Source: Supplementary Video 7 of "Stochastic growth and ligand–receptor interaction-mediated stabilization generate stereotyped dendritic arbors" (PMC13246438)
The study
The authors film the branched dendrites of the PVD sensory neuron in living, levamisole-anaesthetised C. elegans, and compare wild type with mutants lacking the dendritic guidance receptor DMA-1, parts of it, or its extracellular ligands (such as SAX-7 on skin cells), to ask what each contributes to how dendrites develop.

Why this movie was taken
It is one of a set of time-lapses of different genotypes at the L3 and L4 larval stages. This one is a dma-1(null) mutant at L4. It is a single greyscale panel; white is a fluorescent marker showing PVD (the exact marker is not stated for this movie). Frames are maximum-intensity projections of spinning-disk confocal stacks (12 planes, 0.75 µm apart), taken every 90 s. The printed clock runs from 00:00 to 120:00 (read as min:s, 81 frames). Scale bar 5 µm. By the paper's convention anterior is left and ventral is down.

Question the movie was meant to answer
Without DMA-1, what do PVD dendrite branches do over two hours at the L4 stage, and do any change in number or length?

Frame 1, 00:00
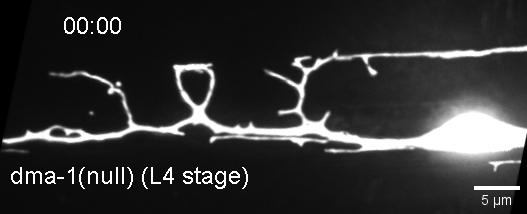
PVD is a nociceptive and proprioceptive neuron whose dendrites normally tile the body wall, sandwiched between skin and muscle. From its soma, primary dendrites run anteriorly and posteriorly. Secondary branches climb dorsally and ventrally, turn into tertiary branches, and sprout quaternary branches, forming repeated "menorahs". Earlier work showed that DMA-1 on the dendrite binds SAX-7 and MNR-1 on the skin together with secreted LECT-2, and signals with HPO-30 to actin regulators. Ligand-bound DMA-1 stabilises branches along ligand stripes, while ligand-free DMA-1 drives outgrowth: ligand mutants have many disordered branches, whereas receptor nulls have few (PMC12680191). This movie asks what branches do at L4 without that receptor.

At the start, the brightly filled soma sends a thick primary dendrite anteriorly, so the primary forms without DMA-1. Branching is sparse and no orderly menorahs are present. Only a few sizeable branches rise dorsally: one bends anteriorly, two converge into a closed loop, and one carries several short stubs before turning into a long process running posteriorly above the soma. Thin processes lie close along the primary, and its ventral side bears almost no outgrowing branches. The neuron can therefore form some branches and even turn them longitudinally, probably using other cues. A single frame cannot show whether the short stubs are growing, retracting or stable.

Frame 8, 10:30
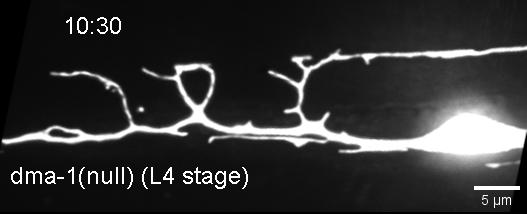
Without DMA-1, PVD's fine branches are still turning over while its larger dendrites hold their shape. The loop sends out a new anterior branch of nearly 4 µm, absent at 06:00 and present at 07:30, which then stays about the same length. Beneath the loop, a thin process shoots about 2.6 µm posteriorly by 01:30. Such fast appearance suggests actin-driven extension, although a branch swinging into the imaged depth could look similar. Initiation is therefore not abolished, though one animal cannot show whether it is as frequent as normal.

Loss happens in parallel. The process beneath the loop gives back nearly all its gain by 10:30. Ventral to the primary, at the anterior end of the view, a faint process lengthens until 03:00, then withdraws by over 5 µm and is out of view by 10:30. The ventral-pointing twig on the long posterior-running process collapses to a nub between 07:30 and 09:00. The thin process beneath the primary near the soma extends slightly, then withdraws its free tip by about 2 µm. Several other stubs barely move. Without DMA-1 binding to skin ligands, twigs may lack an anchor, but retraction also occurs in normal dendrites, so this interval alone cannot attribute it to the mutation.

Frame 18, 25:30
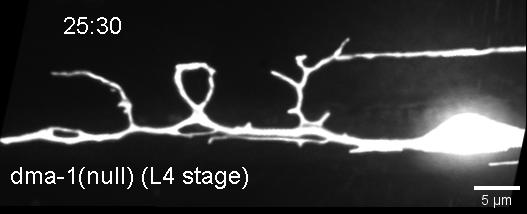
PVD keeps making and losing twigs without DMA-1, so its gains are poorly kept. The loop's new anterior branch, nearly 4 µm long at 10:30, shortens step by step to a nub by 21:00 and is gone by 25:30. A knobbed twig on the loop's anterior arm at 12:00 is only a bump by 15:00. The branch's withdrawal takes several frames, whereas its growth took about one, so it does not look like breakage. Support may be lost, or withdrawal may be active: in wild-type self-avoidance, retraction itself needs actin assembly and myosin (PMC6605669). The stub on the long posterior-running process's ventral side also disappears, and the thin process near the soma loses about another 1 µm.

Growth continues elsewhere. A dorsal stub where the long process begins lengthens steadily, from about 1 µm to about 2 µm. Beneath the loop, a free-ended process extends posteriorly until it appears to meet neighbouring dendrite, enclosing a small gap. Wild-type PVD branches usually withdraw after touching sisters, but a projection cannot prove contact here. The larger branches persist, so the instability is concentrated in fine tips.

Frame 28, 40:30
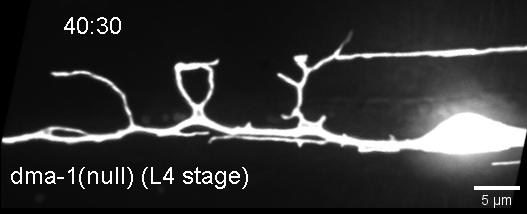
PVD keeps launching twigs without DMA-1, but several last only minutes. The long posterior-running process pushes out a ventral twig of roughly 1 µm by 30:00, and it is gone by 33:00. Short dorsal twigs on the primary also come and go within a few frames. The anterior bent branch loses the nubs along its shaft by 36:00. A separate-looking spot beside it at 28:30–31:30 may be the swollen tip of a very thin twig, or a shed fragment.

Some growth lasts longer. The dorsal stub where the long process begins reaches about 3 µm by 40:30, still slowly advancing, with a dim, thin outer part. The loop's posterior corner extends a twig of about 1 µm by 30:00 that survives to 40:30. The stub low on the branched dendrite first shrinks to a nub, then re-extends to nearly 2 µm between 34:30 and 37:30, so one site can regrow. The process beneath the loop has separated from its neighbour by 28:30, leaving a free end. This fits contact-dependent withdrawal, though a small shift could also open the gap. Growth therefore takes both quick and slow forms, but little length accumulates overall. Weak anchoring and weak outgrowth would both fit, and this movie alone cannot separate them.

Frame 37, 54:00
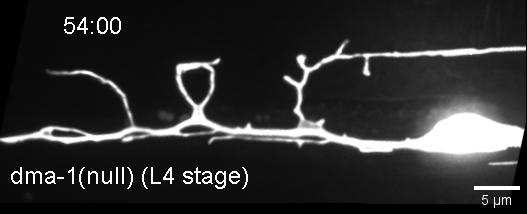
PVD keeps trading twigs without DMA-1, and one thin tip now begins a lasting advance. From 42:00, a free, anterior-pointing end peels away from the underside of the primary between the loop and the bent branch, and by 54:00 it lies roughly 3.5 µm further anterior than at 40:30. It advances mostly by 45:00, often with a swollen tip. This is probably extension, though part could be an attached process unzipping from the primary. At its other end, beneath the loop, the posterior free end meets neighbouring dendrite again by 45:00.

Trimming happens elsewhere. The stub low on the branched dendrite is a nub by 42:00 and gone by 45:00. The dorsal stub where the long process begins shrinks from about 3 to 2 µm, mostly late in the interval, its anterior-pointing neighbour also shortens, and small stubs on the primary near the soma disappear. Even stubs that persisted for tens of minutes are therefore not secured.

Initiation stays fast: the long process's ventral side has a 2 µm, knob-tipped twig at 54:00, absent at 51:00. A twig on the anterior primary, seen at 45:00, is gone by 48:00. The bent branch gains only about 0.6 µm at its tip. The larger branches persist, so other adhesions probably hold them.

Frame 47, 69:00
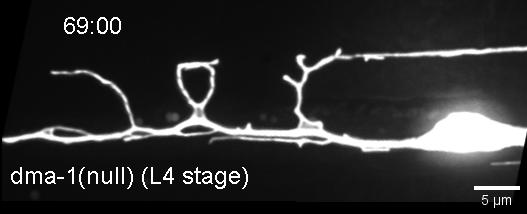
PVD's twigs keep growing and collapsing without DMA-1, and the interval ends with little or no net gain. The thin process beneath the primary near the soma shows one full cycle: by 57:00 its free tip has shot nearly 3 µm anteriorly, about half of that is lost by 58:30, and it is back near its starting length by 64:30. The tip can therefore still drive rapid extension, probably by actin assembly, but it does not hold the new ground.

The knob-tipped ventral twig on the long process halves by 57:00 and is a nub by 58:30. By 60:00 a short spur runs posteriorly from that site, hugging the parent dendrite. This may be regrowth along the shaft, or a twig lying down against it. The dorsal stub where the long process begins keeps shrinking, to about 1 µm, and the bent branch roughly loses its recent tip gain. The anterior-pointing tip beneath the bent branch's base is an exception: it stalls and slips back by only about half a micrometre, so most of its advance is kept. The loop and larger branches persist, again pointing to support that does not need DMA-1.

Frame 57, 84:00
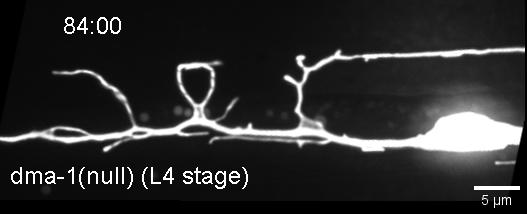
PVD makes clear gains here, showing that extension without DMA-1 can be both sustained and rapid. Beneath the base of the bent branch, the anterior-pointing tip that had stalled resumes, growing anteriorly and ventrally by about 2.5 µm between 69:00 and 79:30, then holds its length to 84:00. This slow advance carries its swollen tip away from the primary, so other adhesion or internal actin support probably suffices for at least a few minutes. Just posterior to the loop, the primary launches a dorsal branch over 3 µm long, absent at 82:30 and present at 84:00, so it grew at more than 2 µm per minute, probably by a burst of actin assembly, unless it swung into the imaged depth. Whether either lasts is still open.

Loss continues: the spur along the long process disappears by 78:00, with only a nub there at 84:00. Beneath the loop, the posterior end is free again from about 73:30, so that apparent contact is still not stable. A small swelling on the bent branch shifts about 1.5 µm toward its base, possibly moving cargo or membrane, or a collapsed twig.

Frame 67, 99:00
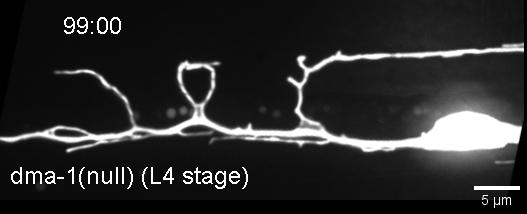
PVD now makes its longest sustained gain, so a dendrite tip can advance for many minutes without DMA-1. The process beneath the bent branch's base pauses until 88:30, extends anteriorly by about 2 µm by 91:30, then slows, ending roughly 4 µm further on by 99:00. Counted from 40:30, this tip has moved nearly 10 µm, in bursts separated by pauses. It runs nearly parallel to the primary, which suggests that some other cue or adhesion supports its longitudinal growth. Its fate remains open.

The branch launched just posterior to the loop has the opposite fate: it reaches about 4 µm at 88:30, is half that by 91:30 and is gone by 94:30. Rapid outgrowth therefore did not secure it, consistent with missing DMA-1-dependent stabilisation, although wild-type PVD also retracts many of its exploratory filopodia (PMC8290545).

Beside the long posterior-running process, another tip enters the imaged region by 94:30 and reaches over 2 µm anteriorly by 99:00. Its origin is hidden, so it may be a side branch or a neighbouring dendrite process. The larger branches persist.

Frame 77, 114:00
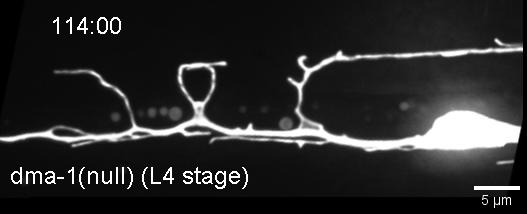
Without DMA-1, PVD's longest gain proves insecure, although the same tip can recover. The process beneath the bent branch's base collapses abruptly: fully extended at 99:00, it is crumpled more than 3 µm back by 100:30, beside a knob that appears briefly on the primary. It stays short for several minutes, then readvances along much the same course from about 111:00, ending only slightly short of its former reach at 114:00. So sudden a loss, after nearly an hour of stepwise growth, looks more like a tip losing its hold than gradual shrinkage, and the regrowth shows that extension remains available. The movie shows neither adhesion nor the cytoskeleton directly.

The tip beside the long posterior-running process runs alongside it until 106:30, then hooks dorsally by about 1.5 µm by 109:30. About half that dorsal reach is gone by 114:00. It can therefore redirect growth, but again keeps little of it.

The twig at the loop's posterior corner gains about 0.7 µm in small steps, so slow growth can accumulate. The larger branches persist, while most length changes remain confined to thin free ends.

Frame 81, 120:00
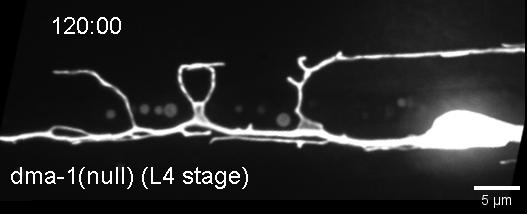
PVD ends the movie as it began, still extending and losing thin processes without DMA-1. The process beneath the bent branch's base advances about 1 µm further anteriorly by 115:30, is already pulling back by 118:30, and has lost a little over 1 µm by 120:00. This second withdrawal strengthens the view that its tip can extend repeatedly, probably by actin assembly, but lacks lasting adhesion or internal support.

The hooked tip beside the long posterior-running process gives up most of its remaining dorsal reach and flattens toward its neighbour, so that turn is not consolidated either. The twig at the loop's posterior corner holds most of its length, a small exception.

Over two hours, then, branches change in both number and length, but most gains are brief, total length barely changes, and the main branches persist without forming menorahs. Initiation and extension still occur without DMA-1, yet they are few. That fits DMA-1 having two jobs: other work shows that it promotes outgrowth even without ligand and, when ligand-bound, stabilises branches (PMC12680191). Persistent turnover here cannot by itself show that outgrowth is normal.

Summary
PVD normally builds menorah-shaped dendrites over the body wall: DMA-1 drives branch outgrowth, and binding to skin ligands guides and stabilises the branches. Without DMA-1, the neuron keeps its primary dendrite and a few large branches throughout, but forms no menorahs. Its thin processes remain active. The loop launches a branch of nearly 4 µm at 07:30 and loses it by 25:30. The process near the soma withdraws by about 4 µm over the first 42 minutes, shoots out nearly 3 µm by 57:00 and returns by 64:30. A branch posterior to the loop appears between 82:30 and 84:00 and is gone by 94:30. Beneath the bent branch, one tip advances nearly 10 µm in steps from 40:30 to 99:00, collapses by 100:30, regrows by 114:00 and is withdrawing again by 120:00. Meanwhile the branched dendrite is trimmed: its anterior twig shortens from about 4 to 1.4 µm. Actin assembly probably drives extension, and missing DMA-1-dependent adhesion and signalling probably leave outgrowth sparse and tips poorly secured; neither is shown directly.

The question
Without DMA-1, PVD branches at L4 change in both number and length, mainly at fine tips, while total dendrite length stays near 140 µm. Initiation is shown by 06:00–07:30 and 82:30–84:00, retraction by 10:30–25:30 and 88:30–94:30, and repeated growth and loss by 69:00–120:00. Short branches on the branched dendrite are fewer and shorter at 120:00 than at 00:00, while the loop's posterior twig is a lasting small gain. The movie answers clearly that branches are dynamic in this neuron. It answers only partly what DMA-1 contributes, but the companion movies help. In the first hour, new dendrite appears here at roughly 0.7 µm per 90 s, against about 2.3 in *sax-7(null)* and 2.9 in *dma-1(ΔLRR)*, both at L4, and 3.6–5.4 in two wild-type movies stamped L3; the gap remains after scaling to dendrite length. So ligand loss leaves much more growth than receptor loss, which fits reports that ligand-free DMA-1 promotes outgrowth (PMC12680191). These are rough measures of single animals, affected by focus and stage; a *dma-1(null)* L3 neuron was more active for its length than this one.

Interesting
1. The loop's two arms stay joined for two hours, although sister dendrites normally repel. They may be fused, adherent or merely overlapping. Closed loops are also plentiful in the *dma-1(ΔLRR)* L4 movie, so they may be common when DMA-1 cannot hold dendrites to skin ligand. Persistence is certain, its cause is not. Photobleaching one arm, electron microscopy, or imaging self-avoidance mutants (*unc-40*, *unc-6*) could distinguish these.

2. The bases of the loop and branched dendrite acquire dim, web-like fillings, visible at the branched dendrite by 54:00 and clear at both by 69:00 and 120:00. These could be thin membrane sheets that take up membrane from retracting twigs, actin-rich swellings like those seen at wild-type branch sites (PMC8290545), or out-of-focus neurites. Confidence is moderate that the webs are real, low on their origin. Separate membrane and actin markers, with finer z-sampling, would test this.

3. Round, dim bodies collect dorsal to the primary from about 25:30, and are larger, brighter and more numerous by 120:00. Similar bodies appear in wild-type, *dma-1(null)* L3 and *sax-7(null)* movies, so they do not depend on losing DMA-1. They could be autofluorescent granules of skin or gut, skin vesicles holding shed dendrite material, or a sign of stress during imaging. Confidence in their appearance is high, in any explanation low. Unlabelled controls, skin phagosome markers and lower light doses would help.

